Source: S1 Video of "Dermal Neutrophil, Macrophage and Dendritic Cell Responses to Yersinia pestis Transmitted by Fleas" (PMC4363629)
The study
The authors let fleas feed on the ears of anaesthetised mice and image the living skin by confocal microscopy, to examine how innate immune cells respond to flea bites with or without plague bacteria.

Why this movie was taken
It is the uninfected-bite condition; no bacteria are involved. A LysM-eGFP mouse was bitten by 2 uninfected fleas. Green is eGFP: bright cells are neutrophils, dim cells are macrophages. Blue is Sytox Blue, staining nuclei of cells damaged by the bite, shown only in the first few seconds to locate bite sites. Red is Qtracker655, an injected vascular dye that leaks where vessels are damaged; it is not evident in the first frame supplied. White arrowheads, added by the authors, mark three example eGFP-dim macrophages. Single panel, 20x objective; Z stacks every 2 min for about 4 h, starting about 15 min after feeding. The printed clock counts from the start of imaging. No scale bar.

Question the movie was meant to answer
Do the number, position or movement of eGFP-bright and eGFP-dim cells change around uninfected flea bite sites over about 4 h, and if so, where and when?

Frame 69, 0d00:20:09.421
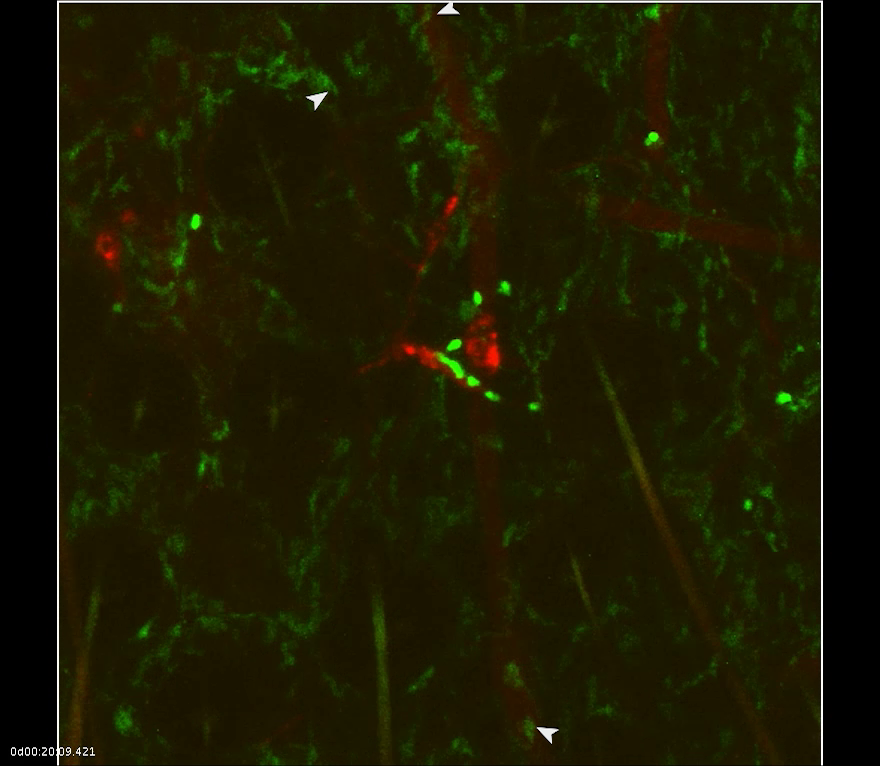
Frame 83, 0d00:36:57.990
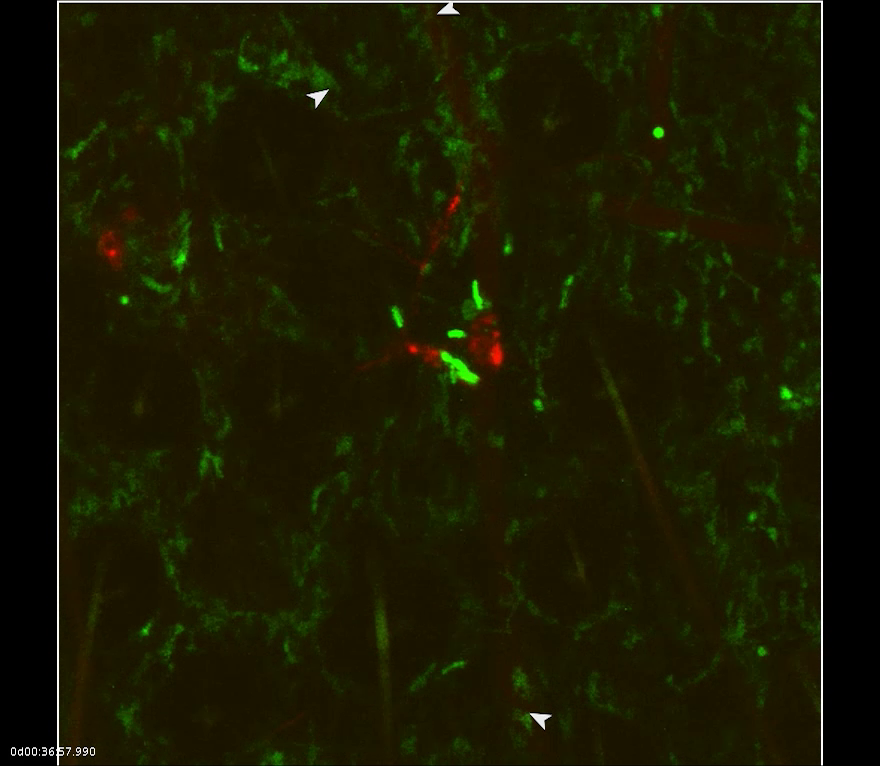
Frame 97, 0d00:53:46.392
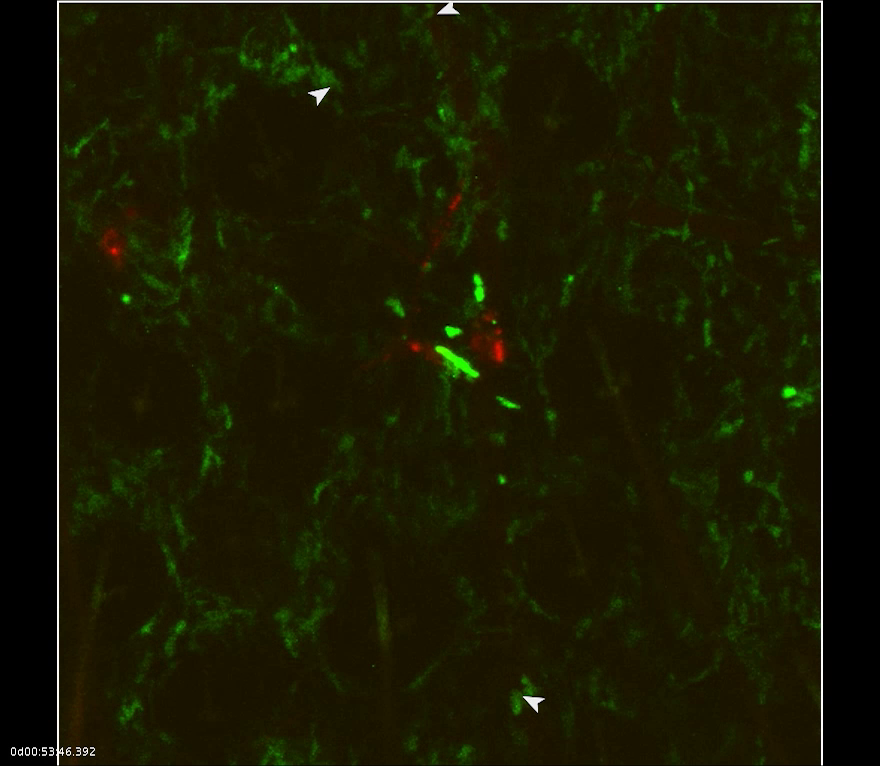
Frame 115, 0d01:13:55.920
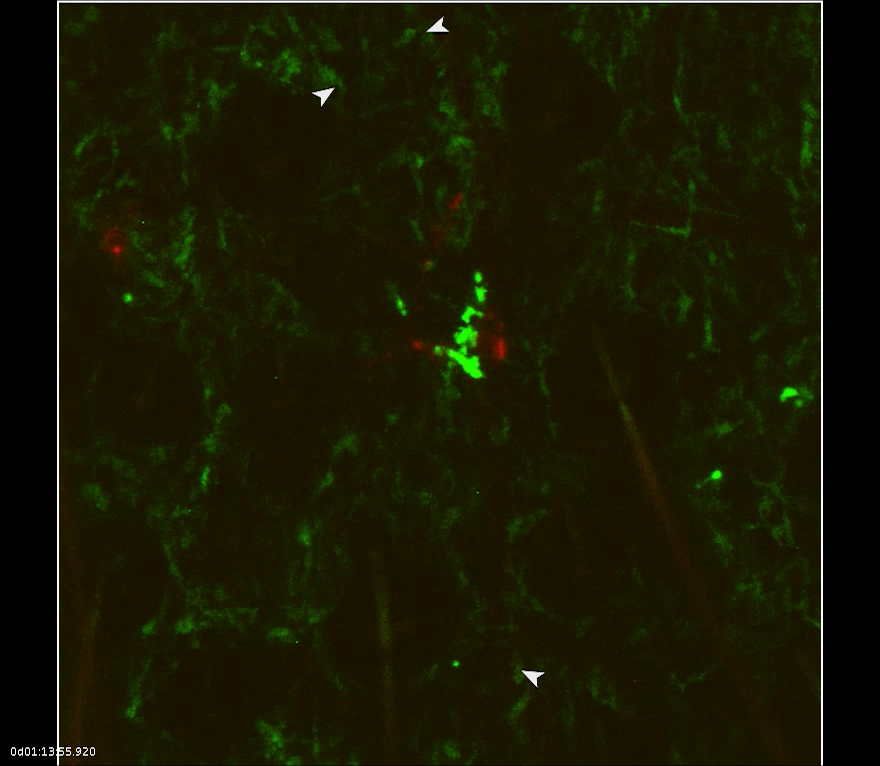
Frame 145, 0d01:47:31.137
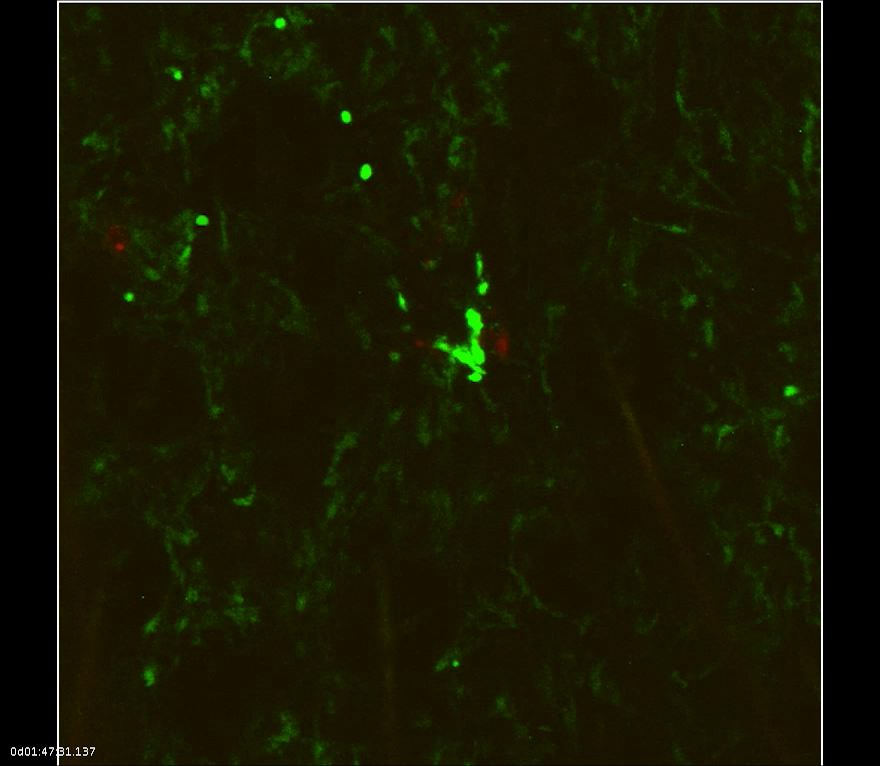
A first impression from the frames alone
A tightly packed, straight neutrophil rod breaks into a ragged cluster within about ten minutes. Seen: from about 47 to 54 minutes the eGFP-bright cells form one smooth straight rod along the dye-rich branch. At 64 minutes the rod is ragged with lobes on its sides, and by 71-74 minutes it is a lobed mass spreading off the branch line. Known: neutrophils can share exit points through a vessel wall. Inference: many cells confined by a small vessel may leave almost together, through a breach or shared exit site, and this starts the tissue cluster. This may be the moment when intravascular plugging becomes tissue swarming. Arrival of other cells on top of an unchanged rod is the main alternative.

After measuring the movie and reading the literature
Flea-bite neutrophil rod gains neighbours, mostly stays put
At one flea bite in living mouse skin, a straight row of neutrophils beside a leaking small vessel turns ragged at about 64 minutes mainly because cells build up next to it; most of the row keeps its place, although one end empties.

No vessel-wall label, Z stacks or single-cell tracks are available, so whether any neutrophil left a vessel cannot be tested here. What can be tested is whether the rod broke up.

The flea has damaged a fine dye-rich branch beside a large vessel, and neutrophils line up on it. The rod is smooth at 47-54 minutes and ragged by 64. That is one event in the only uninfected-bite LysM-eGFP movie supplied.

Most of the rod keeps its place. A drift-corrected strip on its axis holds 452 px of green at 54 minutes, 444 at 64 and 400 at 74, while the upper flank rises from 116 to about 450. In 12 of 12 threshold and width settings the strip keeps 79-103%. Removing half the rod would leave 220 px. The same kind of test finds a dispersal one can see: in S3 a branching cast falls to 43% of its pixels at f68 and 7% at f96.

The results against a fully intact rod matter. Its NW third falls from 118 px to 24 and 15 px, the SE third gains, and only 63-66% of its original pixels remain bright at 74-77 minutes, although 79% was already the value at 57 minutes. A neck joins the NW end to the lobe at 67 minutes, and flank growth exceeds the isolated arrivals in view. One or a few cells probably moved across. This is inference.

The lobe grows where a bright cell had been parked since about 20 minutes. Two cells approach along the branch line at 57 minutes, and two objects then lie at the SE tip. Bright cells near the NW end at 7 and 20-30 minutes argue against a sharp onset at 54.

Among three other movies, one shows clear dispersal of a packed cast (S3), one is equivocal (S2) and one shows no file (S4). None repeats the S1 event exactly, and none has vessel dye.

The paper's figures of this experiment (1D, 2, S2 Fig) give end points, scores and ear photographs; Figs 3 and 4 show the other conditions. None describes the rod. Shared exit sites are known, nearest PMC6456621; capillary neutrophils that never leave are also known.

I put accretion with a few cells leaving one end at about 55%, accretion alone 20%, mass breakout 12%. Saturation, flattening and 3.36-minute sampling limit all three. The result is a modest new setting for known behaviour.

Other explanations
1. Accretion only; rod cells merely slide SE, about 20%. For: SE third gains 91 px as the NW third loses 65 px, f97-f109. Against: neck to the lobe, and flank growth larger than isolated arrivals.
2. Near-simultaneous exit of most of the rod (first reader's reading), about 12%. For: speed (60.5-67.2 min), NW emptying, 34% of rod pixels lost by f115. Against: strip and middle third kept, straight rod seen again f115-119; true dispersal in S3 drops to 7%. Survives if the rod was several cells deep.
3. Full hidden turnover: cells leave and are replaced at once, about 10%. For: steady SE arrivals, bright cells near the NW end at f57, f69, f77. Against: no tracks.
4. Drift, focus or display artefact, about 3%: drift about 2 px, neighbours unchanged.
Separate question, inside or outside the vessel: unresolved. For lumen: narrow straight file along a dye-bearing line. For perivascular or tissue track: dye there is leaked at a bite and lies alongside the rod (red below the rod 139, background 40 at f63).

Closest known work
Nearest, PMC6456621 (opened at passages): many leukocytes share a hotspot into the vessel wall, move within it, often over 20 min, and leave by another. Same: cells gather and leave by one place. Differs: labelled wall, single cells resolved, no bite. Left as new: only the flea-bite setting and a persistent file with a cluster beside it (n = 1).
PMC9672103 (opened at passages): commonly more than 3 consecutive neutrophils exit at one site, mostly near mast cells. Differs: TNF-stimulated venules, pericytes labelled.
PMC4192594 (opened at passages): neutrophils crawl in and occlude capillaries near S. aureus beads and were never seen to leave them. Same: files in fine vessels. Differs: infection, no adjacent cluster; speaks against capillary exit.
PMC8298094 (abstract only): zebrafish swarms develop round one pioneer neutrophil. Same: growth at a parked cell. Differs: species; no pioneer death seen here.
PMC7660907, PMC3280984, PMC3521732 (search openings only): insect-bite imaging, not compared in detail.

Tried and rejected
Connected-object shape cannot separate break-up from a touching neighbour; replaced by the axis strip. First kymograph used a mis-set line without drift correction; replaced in a check. Total green as a conserved quantity: it rises 685 -> 1077 px f103-109, with saturation and possible stacking. Red as a wall marker: fades to background. My earlier claim that the whole rod stays was narrowed after the thirds test, and S2 was moved from loosening to equivocal. A check failed on an import. S3 f52 not used, since its display differs.

